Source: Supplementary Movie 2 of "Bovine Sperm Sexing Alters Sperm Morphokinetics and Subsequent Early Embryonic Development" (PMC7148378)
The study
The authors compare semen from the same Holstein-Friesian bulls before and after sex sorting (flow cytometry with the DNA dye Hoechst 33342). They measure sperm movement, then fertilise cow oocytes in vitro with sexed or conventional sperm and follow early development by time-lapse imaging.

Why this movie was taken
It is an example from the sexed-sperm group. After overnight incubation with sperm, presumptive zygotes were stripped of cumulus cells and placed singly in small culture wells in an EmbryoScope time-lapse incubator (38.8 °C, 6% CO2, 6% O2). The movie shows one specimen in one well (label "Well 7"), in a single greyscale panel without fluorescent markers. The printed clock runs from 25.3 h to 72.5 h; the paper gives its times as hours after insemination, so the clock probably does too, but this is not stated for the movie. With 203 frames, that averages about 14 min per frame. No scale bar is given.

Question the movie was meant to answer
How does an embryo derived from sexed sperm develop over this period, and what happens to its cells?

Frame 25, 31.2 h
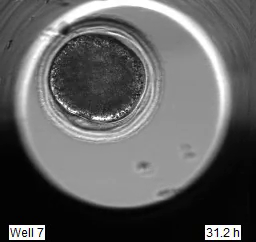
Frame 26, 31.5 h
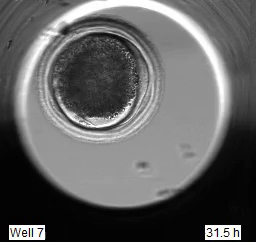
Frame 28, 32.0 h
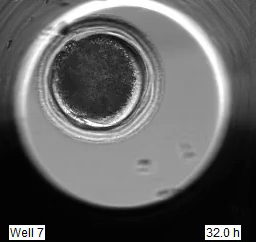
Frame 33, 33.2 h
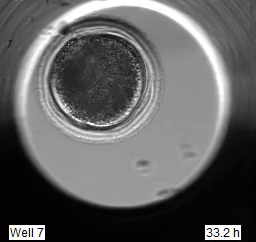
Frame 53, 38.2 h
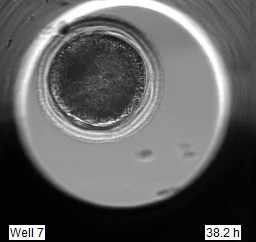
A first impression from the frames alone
Four shape-change episodes spaced by about 8 h, the last leading into lysis. Shape changes begin at 31.2 h (contraction and bleb), 39.4 h (scalloping), about 47.2-48.2 h (notches sharpen, lobes stand out) and about 56.2 h (clear blebs). The notes compare only the first two. Roughly equal spacing of all four would fit an autonomous mitotic oscillator, known to drive periodic contractions in eggs and egg fragments of other animals, that keeps running without proper division. The terminal blebbing might then begin when a failing embryo attempts another mitotic cortical change. The third episode had no burst of movement, and four hand-picked onsets can look regular by chance.

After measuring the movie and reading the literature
Dying cow embryo's early bursts match division times
In one failing cow embryo, the first two bursts of shape change come at the times when cow embryos normally divide, and the final blebbing and collapse came only after its inner movement had nearly stopped, so this movie gives no good support for a clock running without division that triggers death.

Two tests that would settle this could not be run: no marker shows nuclei or CDK1 activity, and no other supplied movie shows lysis. Everything below concerns one embryo.

The first reader saw four shape changes about 8 h apart and suggested a mitotic clock running without division, its last beat leading into lysis. Two of the four are solid. Motion rises about fivefold at 31.2-31.8 h and about 2.5-fold at 39.4-40.1 h. The first is a transient contraction; the second permanently lobes the outline. The third is weaker: its only spike falls where the clock jumps from 47.2 to 47.8 h. Matched for time lag most of it goes, although notches sharpen afterwards and differences stay modestly raised. The fourth has no sharp onset; blebs are clear by 56.9 h and collapse comes at 57.8-58.2 h. By peak times the intervals are 8.25, 7.75 and 10.3-10.7 h.

Two of two dividing embryos have bursts or visible divisions at cleavage times: Movie 4 at 26.3, 35-36 and 42-45 h, and Movie 3 at about 31 and 39 h by eye, nearly the times seen here. The paper's mean stage times agree for 2 and 4 cells, and published second and third cattle cycles last 9.1 and 8.1 h. Ordinary division timing therefore explains episodes 1 and 2 and possibly 3. That they are mitoses is inferred. Movie 4 also has a motion rise at 30-34 h without division, so motion alone is not proof.

The last step is least like a beat. Fine motion fades in four of four sectors, nearly stopping at 52-54 h, before partly reviving and ending in collapse. At equal frame lag, this embryo falls to 0.08, while Movie 4 holds 0.37-0.45 over 46-72 h; but Movie 4 dips to 0.22 near 40 h, so quiet spells are normal and only the depth is unusual. Movie 3 could not be compared because its embryo left the measured area.

Evidence against my reading: episode 1 leaves no clear two-cell outline, motion revives before lysis, peak spacing is still more regular than 97% of random sets, and cattle can have a 7.4 h fourth cycle. Stacked cells, failed first cytokinesis (known in human parthenotes) and a handling effect at the gap remain open. Movie 1's uncleaved cell shows two contraction rounds about 11 h apart, a separate lead of n = 1.

Overall: real events, largely known timing, and an untested, unsupported link from clock to lysis.

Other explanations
1. Failed first cytokinesis, then an on-time multi-lobed round (about 40%; a version of the best explanation, since the timing is still the ordinary cycle). For: contraction and recovery in frames 25-33. Against: Movie 4's stacked 2-cell stage also looks like one disc (frames 40-50).
2. Oscillator running through all four episodes without proper division, triggering lysis (about 5%). For: first two intervals equal; one-disc look after episode 1. Against: lasting lobes from episode 2; no clear third burst once the gap is matched; longer fourth interval; near stillness at 52-54 h.
3. Lysis on entering a short fourth cycle (about 10%). For: published 7.4 +/- 1.5 h cycle; motion revives from 54 h. Against: Movie 4 has no burst between about 46 and 82 h (n = 1); blebs and collapse, no furrow seen.
4. Handling at the 47.2-47.8 h gap set off the decline (about 15%; could coexist with the above). For: coincidence and cadence change. Against: motion drifts down from about 45 h; no well shift. Not testable further.
5. Quiet spell of the normal lag phase rather than decline at 52 h (about 15%). For: lag phase is defined by barely any cell movement; Movie 4 dips to 0.22 at 40 h. Against: Movie 4 never falls as low as 0.08.
6. Artefact: explains most of the episode-3 spike only.

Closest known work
Nearest opened: PMC3348877 (by keyword): bovine time-lapse, 638 blastocyst-forming embryos, second and third cycles 9.1 and 8.1 h, then a 41.5 h lag in the fourth cycle or a short 7.4 h fourth cycle. Same spacing as episodes 1-3; differs in that those embryos lived. Left as new: only a single-embryo description of fading motion before lysis, which cannot be generalised.
PMC7148378 (source, opened): same embryo; lysis named, stage times plotted, spacing not discussed.
PMC10036495 (by keyword): bovine multipolar division 19.2%, ruffling membrane 13.1%, reverse cleavage 1.6%; lag phase with barely any movement. Covers odd first divisions; no lysis timing in passages read.
PMC5484709 (by keyword): human parthenotes and normal embryos; furrow appears, cell recovers to one cell, mostly in the first cycle. Resembles episode 1; other species.
PMC5636809 (by keyword): Cdk1-guided surface contraction wave in starfish oocytes; cites Hara 1980 on a cytoplasmic clock in Xenopus eggs (title seen only). General precedent for the reader's idea; no cattle, no lysis.
PMC9604948, PMC9528162: abstracts only, not opened.

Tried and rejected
Motion spike as proof of episode 3: rejected because of the 0.6 h clock gap. Uniform time axis: replaced by the printed clock. Movie 3 as a measured control: its speckle index drops to 0.05-0.13 at 60-68 h, which looked like a healthy embryo going still; frames show the embryo had moved out of the measured circle, so this says nothing either way. It was used by eye only. Claim that the healthy embryo shows no fade: narrowed, since Movie 4 dips to 0.22 at 40 h. Claim that every burst in Movie 4 is a division: narrowed, since motion also rises at 30-34 h. Dark area as a test of one cell versus two stacked: inconclusive. Pale right-hand zone at 48-50 h as an early lysed cell: brightness change small (76 to 82), not claimed. Random-spacing test: does not correct for onset choice.

